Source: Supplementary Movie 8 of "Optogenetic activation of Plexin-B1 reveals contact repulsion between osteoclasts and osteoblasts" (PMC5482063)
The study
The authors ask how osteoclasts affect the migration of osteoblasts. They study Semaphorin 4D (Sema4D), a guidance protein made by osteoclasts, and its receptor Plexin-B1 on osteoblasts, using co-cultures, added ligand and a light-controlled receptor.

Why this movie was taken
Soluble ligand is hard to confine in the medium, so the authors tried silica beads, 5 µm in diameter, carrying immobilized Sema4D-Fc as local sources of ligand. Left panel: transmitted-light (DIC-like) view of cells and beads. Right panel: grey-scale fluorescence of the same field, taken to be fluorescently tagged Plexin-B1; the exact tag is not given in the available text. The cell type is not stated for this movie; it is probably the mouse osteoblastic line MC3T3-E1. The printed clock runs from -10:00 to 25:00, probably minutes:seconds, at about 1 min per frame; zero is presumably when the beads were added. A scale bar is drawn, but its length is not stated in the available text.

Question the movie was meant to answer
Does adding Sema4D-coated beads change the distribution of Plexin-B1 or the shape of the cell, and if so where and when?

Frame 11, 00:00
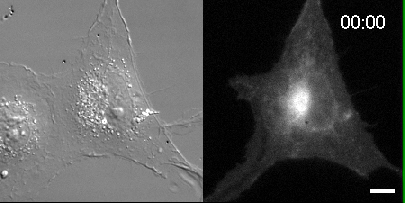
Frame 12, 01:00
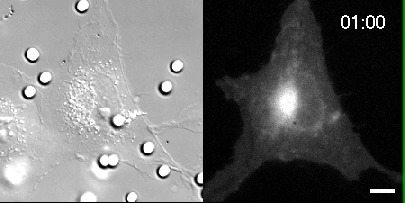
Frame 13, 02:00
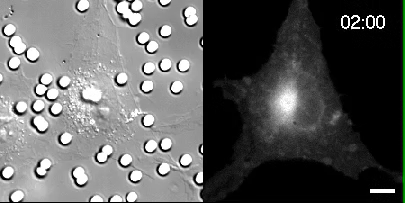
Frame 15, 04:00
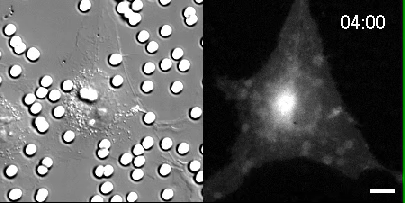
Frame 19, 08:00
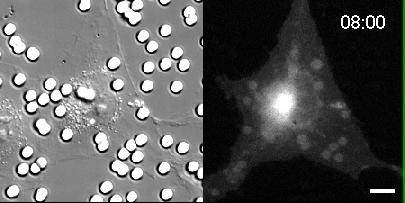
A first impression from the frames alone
Plexin-B1 gathers under Sema4D beads after a lag of about a minute, fills in over minutes, then holds at a plateau. Seen: two beads overlie the cell at 01:00 with almost no extra signal. Both have clear spots at 02:00, spots multiply by 04:00, and they level off around 06:00-08:00. Off-cell beads stay dark and discs follow moving beads. Established: immobilized ligand can trap receptor diffusing in the membrane. Inference: this is local receptor capture limited by ligand sites, contact area or mobile receptor. The growth over minutes is hard to explain by silica lensing alone. There are no uncoated or Fc-only beads to exclude wrapping or nonspecific adhesion.

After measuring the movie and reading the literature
Plexin-B1 gathers under Sema4D beads within minutes
On one cell, all 15 Sema4D-coated beads that could be followed gathered the fluorescent receptor Plexin-B1 beneath them within about four minutes of coming into view and most then held it, which the paper itself already shows with a time curve and control beads.

What could not be tested comes first. The movie has no control beads, membrane marker, bleaching or change of ligand density. It shows that receptor signal gathers, not how it arrives or why it stops rising.

Osteoclast Sema4D acts through Plexin-B1. Here beads carrying Sema4D-Fc are dropped on one cell with tagged receptor; the supplement identifies it as COS-7 with Plexin-B1-mCherry, not an osteoblast.

The observation holds. I located beads in transmitted light and compared fluorescence under each with a bead-free ring. The ratio is 0.97 at 01:00 (two beads), 1.39 at 02:00, 1.72 at 03:00, 1.85 at 04:00, then about 1.8-2.0 apart from two rescaled frames; off-cell beads stay about tenfold lower in contrast. Bead-free sites on the cell average near zero in the same frames, though single sites scatter widely. All 15 of 15 tracked beads gain signal, with a mean time constant near 1.2 min.

Some measurements go against the tidy version. Half level is reached in the first frame in 5 of 15 beads and by the next in 12 of 15, so the 'lag' rests on two beads and one frame interval and may be only the wait for firm contact. Two of 15 beads were still well below their late level at 06:00-09:00, and two fade at the end. The display black level jumps in frames 13-14 and 21-22, and the cell body dims by about a seventh after beads arrive, inflating ratios somewhat.

Ligand-specific capture is nevertheless well supported, mainly by a control outside the movie: hIgG1 beads give about 1.03 against 1.86, and 0% against about 95% of beads clustered (Supplementary Fig. 7c,d). That removes lensing, nonspecific adhesion and Fc recognition as main causes. Sema4D-dependent wrapping could still add membrane.

None of this is new. The text cites this movie for rapid clustering. Supplementary Fig. 7a uses this cell and 7e plots the curve in five cells. Fig. 9h places clustering at 3 min, and the authors told reviewers the beads supplied clustering kinetics. They also report that RhoA and RhoGEFs do not respond. The two other movies opened show no beads in the frames viewed. The nearest independent work opened, DDR1 gathering on collagen beads in COS-7 cells, uses the same logic.

The residue is small. This cell fills faster than the published average even by the clock (0.90 against about 0.67 at 05:00), so staggered landing is not the reason; cell variation or normalisation may be. Real, specific, and already plotted: scored low.

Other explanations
1. Silica lensing or bead fluorescence: about 2%. Off-cell beads nearly dark; hIgG1 beads give no disc. 2. Nonspecific adhesion, wrapping or Fc recognition as main cause: about 3%; the hIgG1 control speaks against all three. Sema4D-dependent wrapping adding membrane as a contributor: about 20%, untested; the paper's cartoon draws a hemispheric contact. 3. The lag is only settling before firm contact, not a receptor delay: about 60%; favoured by 5 of 15 beads at half level in the first frame, not separable at 1 min sampling. 4. Display rescaling: explains brightness steps at frames 13 and 21, not local contrast, since sham sites stay near zero in the same frames.

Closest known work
PMC5482063 (source, opened): same cell, same time course, plus the control the reader asked for; differs only in not aligning to each bead's landing. Nearest independent: PMC5489314 (passages opened), DDR1 recruited to 3 µm collagen-coated beads in COS-7 cells against BSA beads; same assay logic, other receptor, fixed cells at 2-4 h, no minute-scale curve in the passages read. PMC7854231 (passages opened): its protocol. PMC2714859 (search opening only): diffusion-trap test for acetylcholine receptor. PMC8350011 (search opening only): semaphorin-plexin complexes in live membranes. No other Sema4D-bead Plexin-B1 movie came up in five searches. Left as new: nothing beyond per-bead alignment in one cell.

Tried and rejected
Lensing (off-cell beads nearly dark). Display scaling as cause (sham sites near zero). Staggered landing as the whole cause of the rise (landing-aligned mean still rises over 1-3 frames). Staggered landing as the reason the published curve is slower: rejected for this cell. A uniform one-minute lag: not supported (5 of 15 beads at half level in the first frame). Bead controls in other movies: none found in the two opened.

